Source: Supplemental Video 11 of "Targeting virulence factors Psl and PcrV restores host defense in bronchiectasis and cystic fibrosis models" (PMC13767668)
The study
The authors put P. aeruginosa embedded in agarose beads (sieved to roughly 40-100 µm) into the lungs of mice by the oropharyngeal route, film immune cells in the lungs of living, anaesthetised, ventilated animals through a suction-stabilised window, and test what an antibody against two bacterial virulence factors does.

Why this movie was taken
It is one of a series filming neutrophils at different times after bead infection; this one is at 72 hours. The mice are Catchup reporters, without antibody treatment, in which Ly6G-driven tdTomato labels neutrophils (red). P. aeruginosa beads are green; red and green signals that overlap on screen appear yellow. Single panel, spinning-disk confocal with a 10x objective; the methods describe z-stacks 50 µm deep in 5 µm steps. The printed clock counts from the start of recording and runs for about 65 min. Scale bar 50 µm.

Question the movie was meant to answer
Three days after infection, where are neutrophils relative to the bacterial beads, and how, if at all, do they move over about an hour?

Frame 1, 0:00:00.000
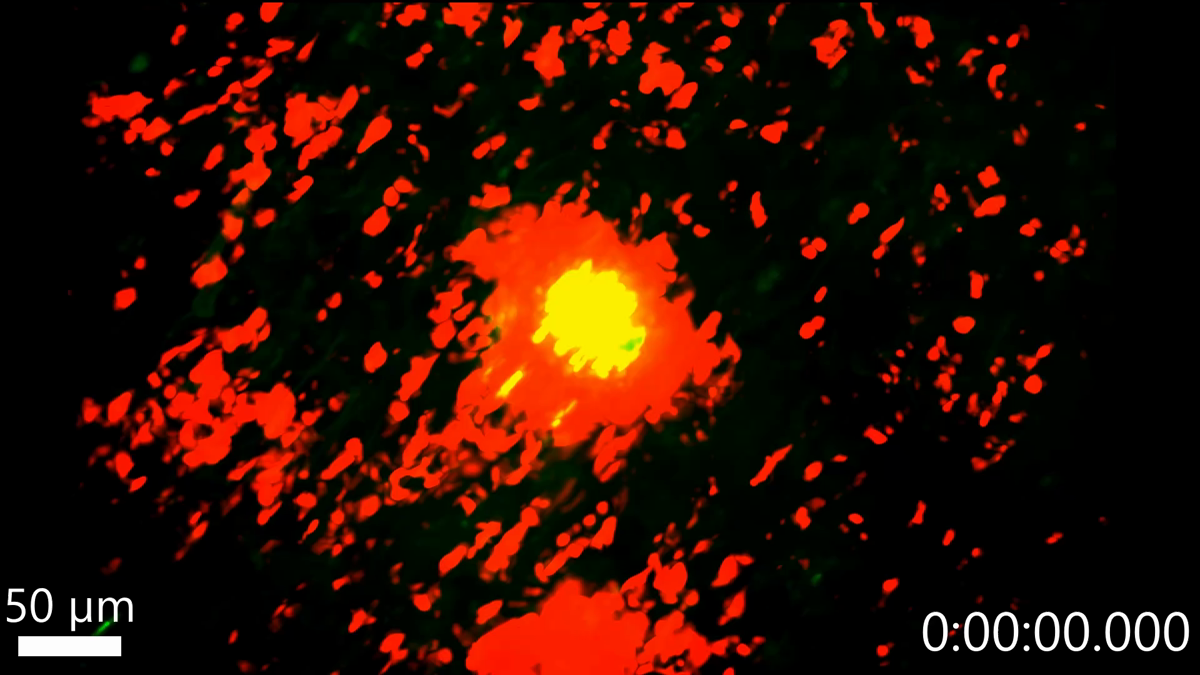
A mouse lung is holding a three-day-old infection that it has walled in with neutrophils but apparently not cleared. The agarose bead stands in for the matrix-bound aggregates of chronic airway infection: it keeps *P. aeruginosa* from being swept out and is too large for any single neutrophil to engulf. Neutrophils normally pass through or wait in lung capillaries; bacterial products, complement and chemokines such as CXCL1/2 draw them into the airspaces, and neutrophils already at a target can release LTB4 that recruits more, producing a swarm.

Here a bacterial core about 50 µm across sits inside a neutrophil mass roughly 130 µm wide, so dense that the tdTomato cells merge. Bacterial signal overlaps tdTomato across nearly the whole core, but in a stack 50 µm deep this cannot separate cells on the bead from cells within it. Two short bacterial streaks in the mass may be shed or ingested bacteria. A second mass, cut off by the field edge, shows no bacterial signal; its bead may lie deeper or out of view, or be gone. Elsewhere many neutrophils remain single or in small groups, often elongated along a shared diagonal, perhaps following the tissue architecture or smeared by breathing.

The next hour tests whether these outlying cells still migrate to the bead, patrol, or stay put, and whether the cluster is still growing.

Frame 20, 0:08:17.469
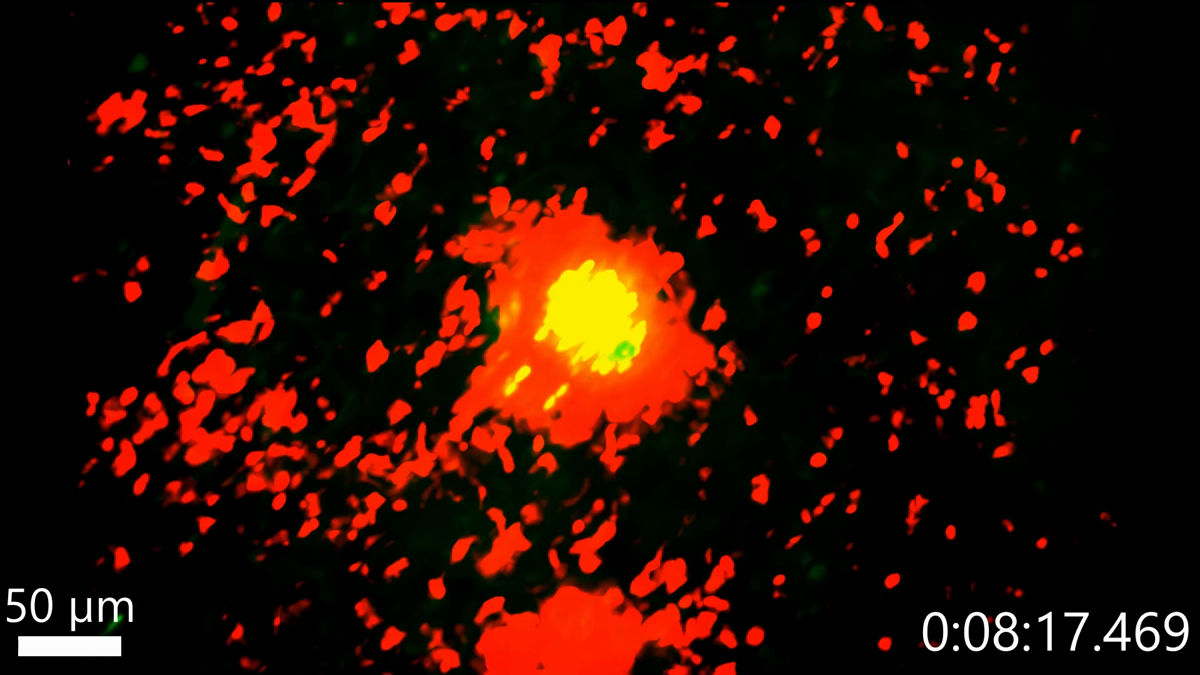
The neutrophil cluster is holding its position around the bacteria rather than growing, as expected if loss and arrival balance or if few cells are moving in or out. Over eight minutes the bacterial core keeps its size and place, the dense tdTomato mass gains nothing and looks slightly smaller as smeared fringe strands separate from it, and no stream of cells converges on it. Swarming neutrophils in other tissues are often described as crawling at around 10 µm per minute, which would carry many outlying cells about 80 µm, far enough to reach the mass.

Most outlying neutrophils do not travel. After allowing for the shared tissue shift, the typical traceable cell ends about 4 µm from where it began, probably lodged in capillaries or adherent. Roughly one in six moves more than 10 µm, on the crowded and the sparser side alike and with no bias toward the bead, so a minority is motile but not homing. Cells at the cluster's fringe bend, separate and rearrange.

The shared diagonal elongation comes and goes between time points, so it was mostly breathing smear, not tissue alignment. The two bacterial streaks persist in place, which favours held bacteria over bacteria carried by roaming cells.

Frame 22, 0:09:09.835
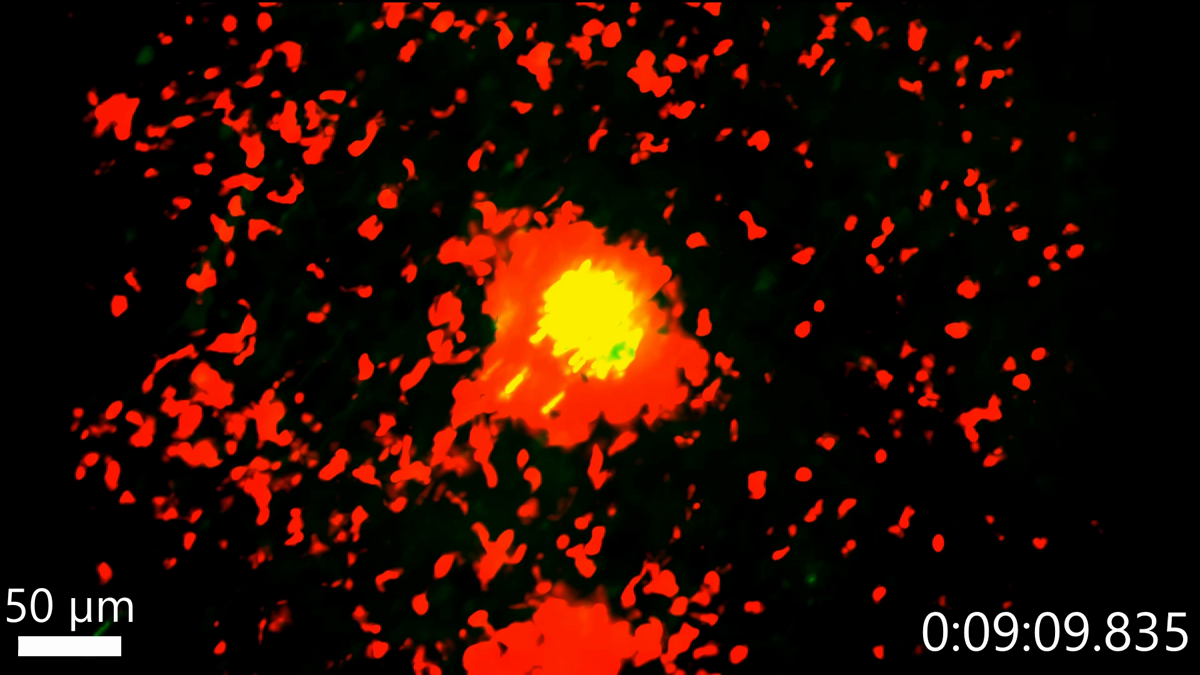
The neutrophils show no directed approach to the bacteria over these 52 seconds. Cells on opposite sides of the bead shift together by several micrometres in the same direction, so those on one side seem to approach while those on the other seem to retreat. A chemotactic response would bring both inward; this shared shift is probably the lung moving under the window.

Relative to their neighbours, most outlying neutrophils keep their places but change outline: some bend or round up, and parts of the crowded groups beside the cluster separate. They are probably remodelling their actin cortex and probing locally, though breathing distortion could account for some of this. Under a minute is too short to call them arrested.

The dense mass still encloses the bacterial core, with no clear gain or loss. The two bacterial streaks run parallel to the jagged edge of the core, so their length is probably motion smear and they may be small compact foci; my earlier reading of them as held in place still fits.

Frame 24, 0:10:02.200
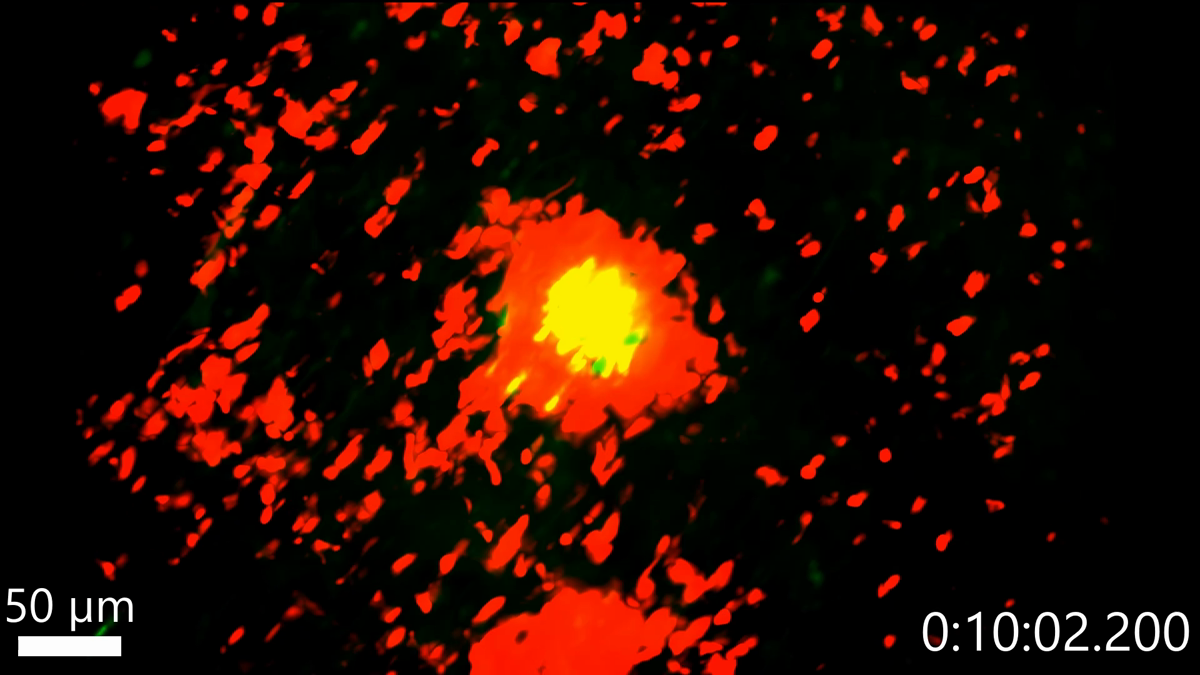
The neutrophils still hold around the bacteria without net approach. There is only one new view in this interval, and in it cells on both sides of the bead have shifted together by roughly 5 µm and most regain the shared diagonal elongation. Crawling cells would not turn and stretch in unison, so this is mostly lung movement. Between the two dense masses, the branched neutrophil group now looks like one compact, stretched body. Some cells there may have moved closer together, but that cannot be separated from the distortion.

The two bacterial foci within the mass keep their places and look shorter, strengthening the view that they are compact and held there, in the matrix or by neutrophils. At the core's lower edge, two small bacterial patches now lack tdTomato overlap where one did before, together about 2% of the core. They could be bacteria not covered by neutrophils, but a slight mismatch between channels in moving lung could expose them too, so they are not evidence of escape or killing.

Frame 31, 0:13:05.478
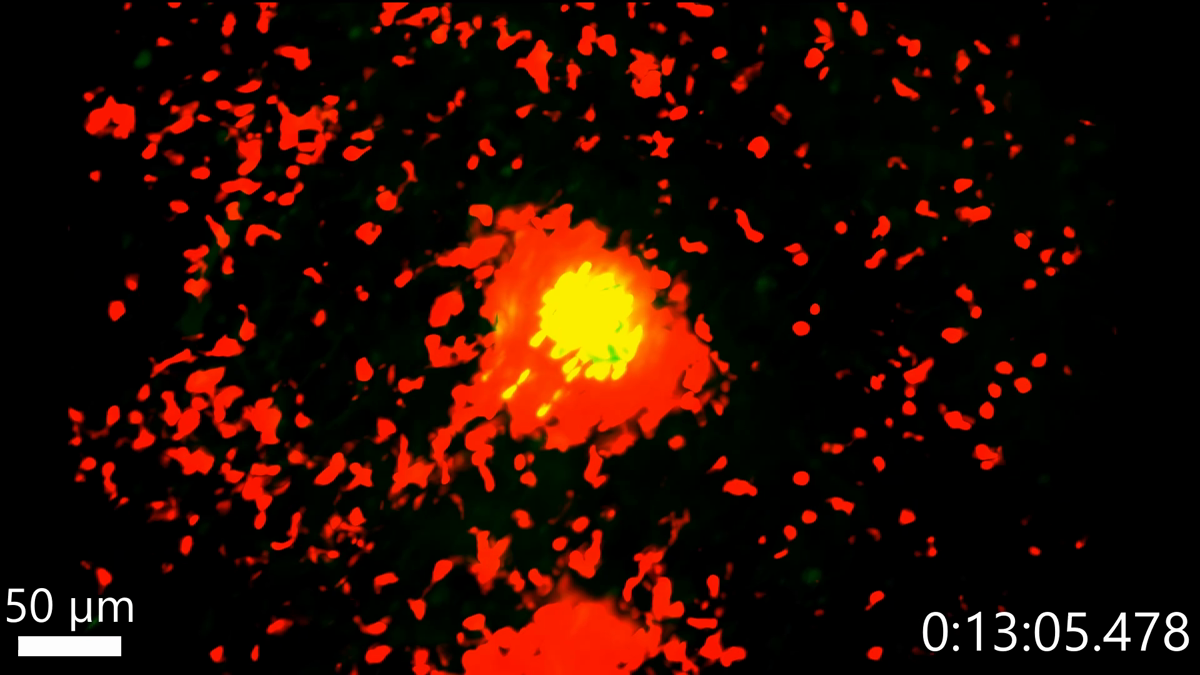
The neutrophils keep the bacteria enclosed with no visible net recruitment. On the sparser side, most single cells look compact once the stretching lifts and keep their neighbours while shifting together by about 5-7 µm. Cells on the crowded side shift similarly, so this is mainly tissue displacement. Round cells that keep their places fit lodged or adherent neutrophils better than polarised, crawling ones, though three minutes cannot exclude slow migration. The fringe is less settled: beside the cluster, a clump splits into two bodies and a small ring of cells loses its gap, probably by local shape change or short crawling.

The neutrophil group between the two masses looks branched again, so its earlier compaction was mostly distortion. Uncovered bacterial patches come and go around the core, favouring channel mismatch. Extra bacterial foci now resolve between the core and the two persistent ones, suggesting a held scatter of small deposits.

The first 52 seconds look identical, even in their blur, so they may be repeated images and not evidence of arrest.

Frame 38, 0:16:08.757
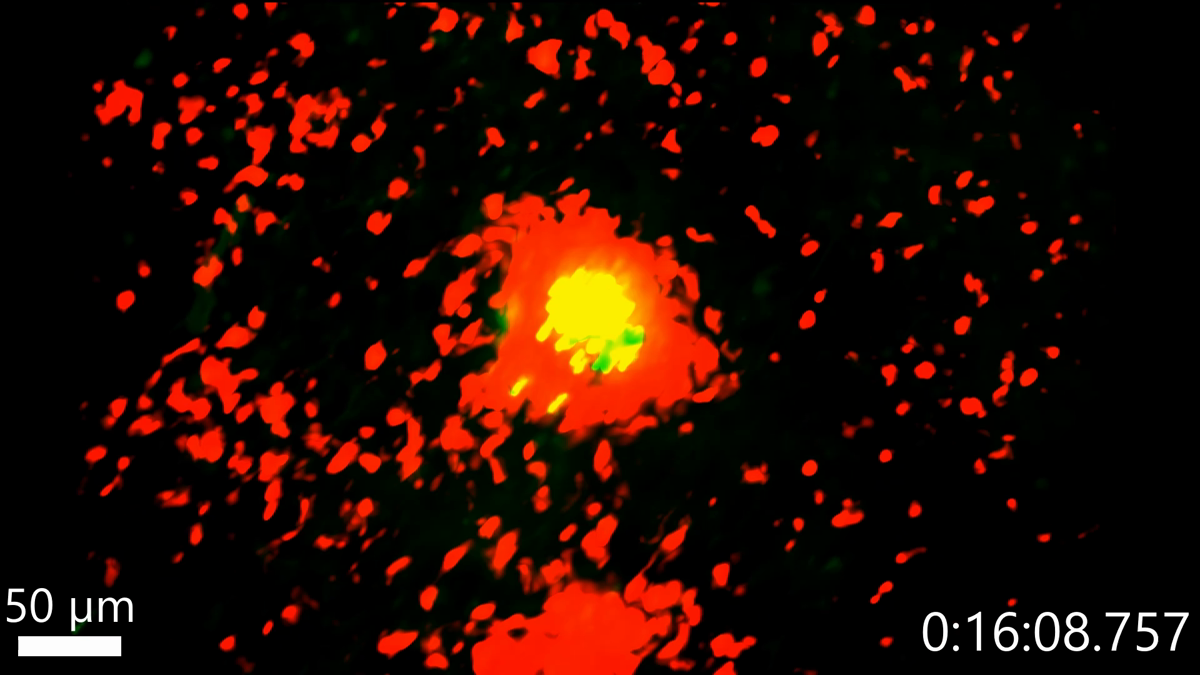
Neutrophils still enclose the bacteria without visible net recruitment, but their cover has begun to thin at one edge of the core. Bacteria without tdTomato overlap rise from about 1% to 4% of the core, nearly all on the side facing the second mass and the sparser lung. The lung is now back near its position at 0:10, when about 2% was uncovered, so channel mismatch alone is a weaker explanation. Neutrophils there may be moving off, dying or changing depth; none of this shows escape.

The fringe also keeps rearranging. The strand linking the mass to the crowded side breaks into separate cells and small clumps, a compact body beside the mass opens into a ring, and the branched group between the two masses is remodelled. Short crawling and actin-driven shape change probably explain this, but no cells stream inward.

By contrast, most single neutrophils on the sparser side keep their spacing, and both sides end displaced together by about 6-7 µm, again tissue movement. The bacterial core and two foci persist.

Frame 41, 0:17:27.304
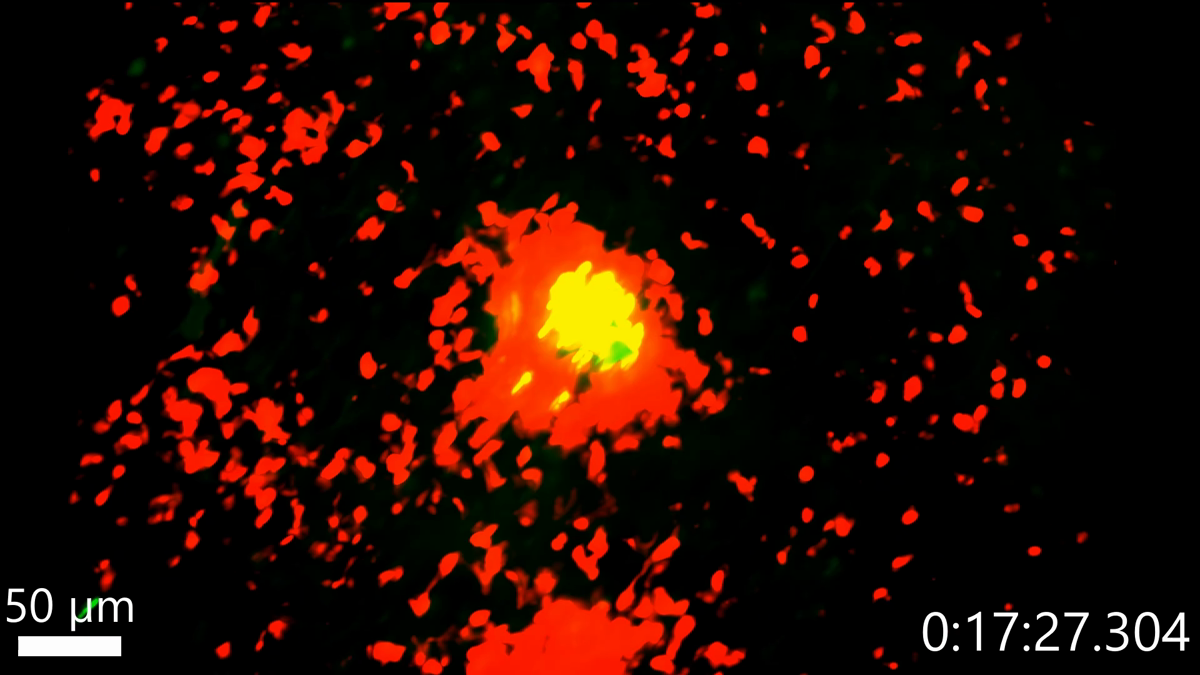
Neutrophils still surround the bacteria without visible net recruitment. The images are repeated until one new view appears, in which cells on both sides of the bead have shifted together by roughly 4-7 µm, as moving lung would produce; their outlines sharpen too. A gap opens in the mass's fringe toward the crowded side, and the neutrophil group between the two masses looks branched again, but one step cannot separate crawling from distortion.

The bacterial core and its two foci do not follow the neutrophils' shift, so the channels are mismatched by several micrometres and exactly which bacteria are uncovered cannot be read here. The tdTomato-poor gaps under the core, however, move with the neutrophils: one now lies mostly beyond the bacteria as a dark cleft, while the other exposes a different part of the core. The uncovered share stays near 3-4% despite the shift. The neutrophil layer probably does have local gaps.

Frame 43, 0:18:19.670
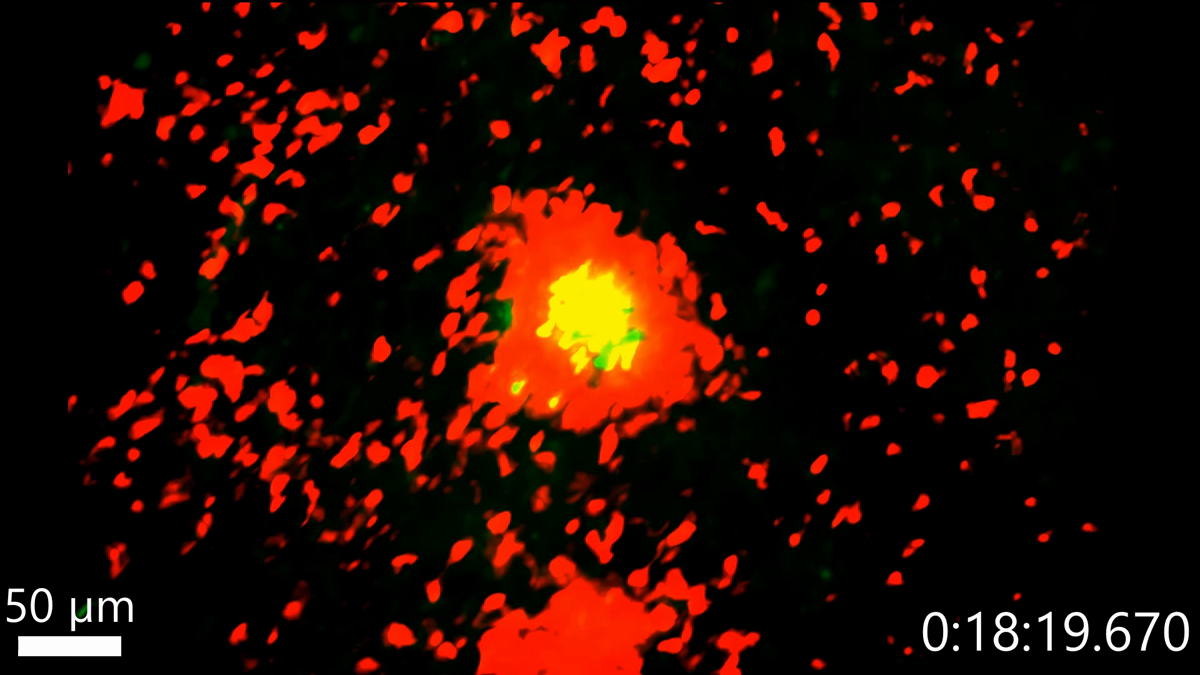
The neutrophils still enclose the bacteria without visible net recruitment. There is one new view, and in it neutrophils on every side of the bead have shifted together by about 7-10 µm. Single neutrophils can crawl that far in about a minute, but not all in the same direction, so the lung moved. The second mass shows more of itself by the same shift, not by growth.

Against this background, a neutrophil clump far out on the crowded side compacts while a ring-like group near it breaks into separate bodies, probably local shape change. Thin strands joining paired cell bodies near the second mass persist, so they may be stretched cells or trailing tails.

The bacterial core stays put and its two foci shorten slightly the opposite way. Faint tissue signal in the bacterial channel moves only part of the way with the neutrophils, by roughly 4 µm, so that channel as a whole probably caught the lung at a different moment. The uncovered patches at the core's edge remain about 4% of it, and they do not show lost containment.

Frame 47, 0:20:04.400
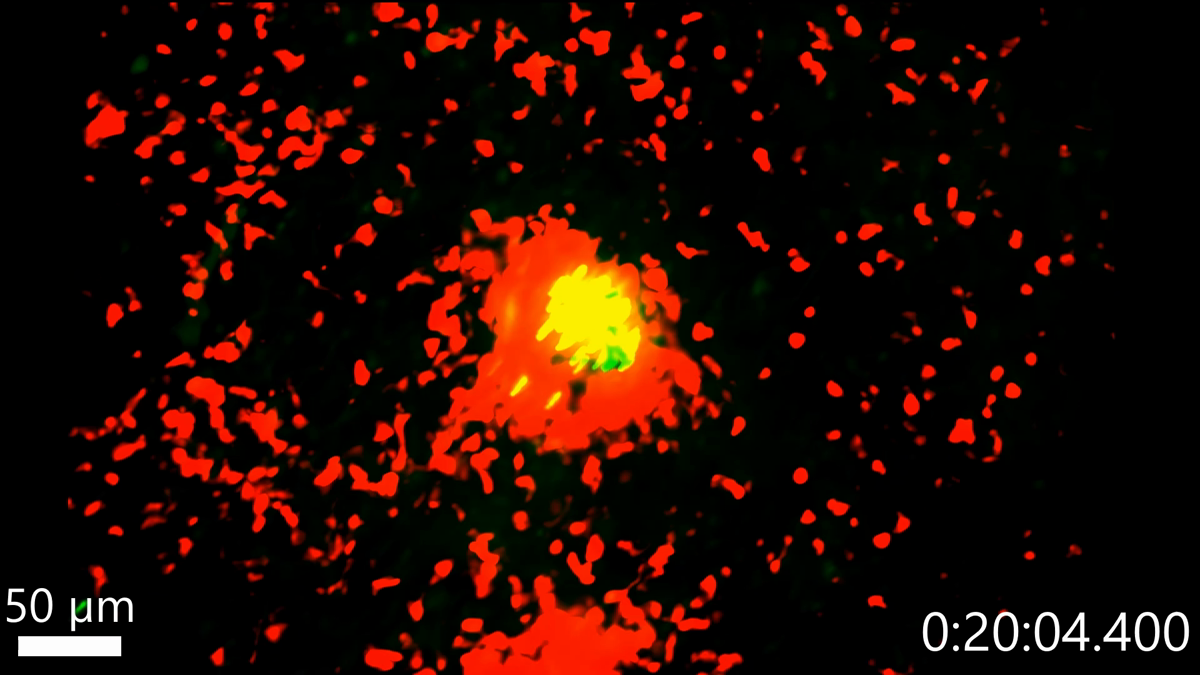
Neutrophils still hold around the bacteria without visible net recruitment. Cells on both sides of the bead and in the dense mass shift together by about 12-13 µm, mostly between the last two views. Migration toward the bacteria would not carry all of them the same way, so the lung moved. After allowing for that, most single cells on the sparser side keep their neighbours and look compact, fitting lodged or adherent neutrophils. Nearer the mass, fringe cells separate on one flank and a branched group narrows, while a Y-shaped body persists; some local shape change is likely, although the shared stretching also lifts.

The bacterial core and both foci barely move, so the core now looks off-centre in its neutrophil mass. That is not evidence of bacterial escape. Faint tissue signal in the bacterial channel, including a patch beside the mass that neutrophils now overlap, also stays nearly still across the field. The offset therefore comes from the channels recording different lung positions, more than from bacteria lying at another depth. Uncovered bacteria now make up about 6% of the core.

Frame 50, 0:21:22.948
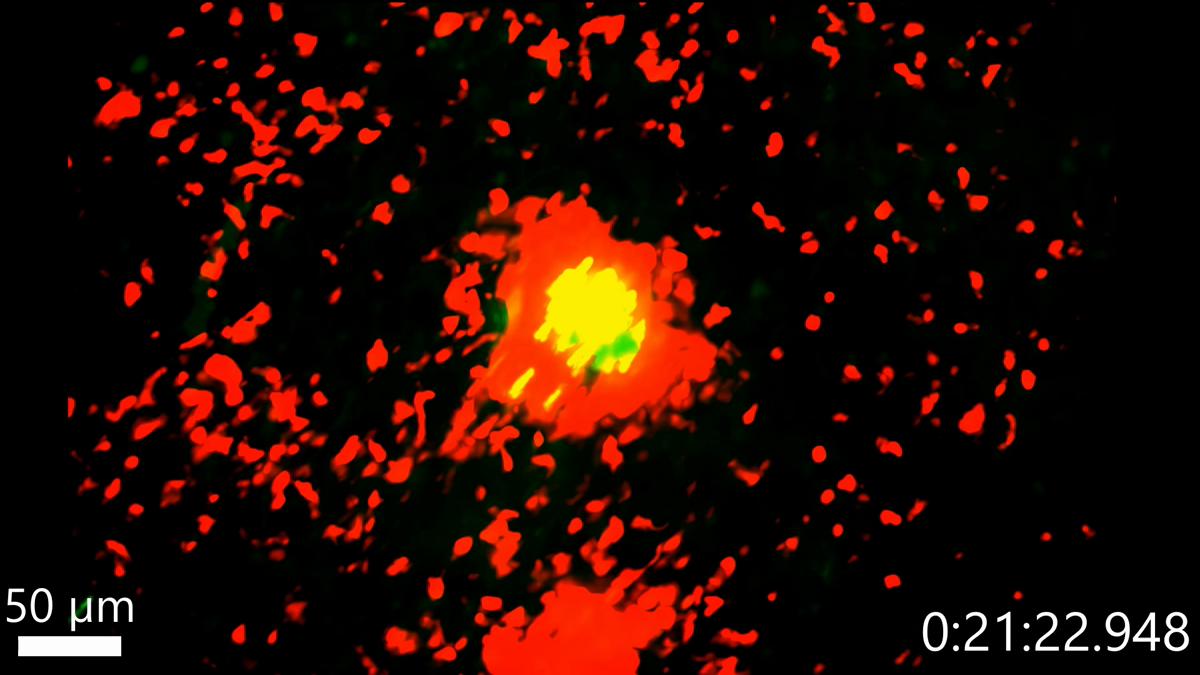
The neutrophils still surround the bacteria without visible net recruitment. In the one new view, single cells, the dense mass and the second mass have all shifted together by about 8-13 µm. That brings the bacterial core, which barely moves, nearer the centre of its neutrophil mass, largely undoing its previous off-centre look. Such a reversible shift fits a moving lung, not chemotaxis or bacterial relocation. The second mass again shows more of itself because it has shifted into view, not because it has grown.

The cleft in the neutrophil mass slides back under the core, where bacterial signal now fills part of it, and the faint bacterial patch beside the mass loses its neutrophil overlap. About 7% of the core lies uncovered, a little more than the 4% seen when the lung was last in this position, which supports a real and slowly widening gap in the neutrophil layer but does not show escape.

Most single neutrophils keep their neighbours. An L-shaped fringe body separates and a V-shaped one becomes compact, perhaps through local shape change, but the diagonal stretching has returned, so distortion could explain both.

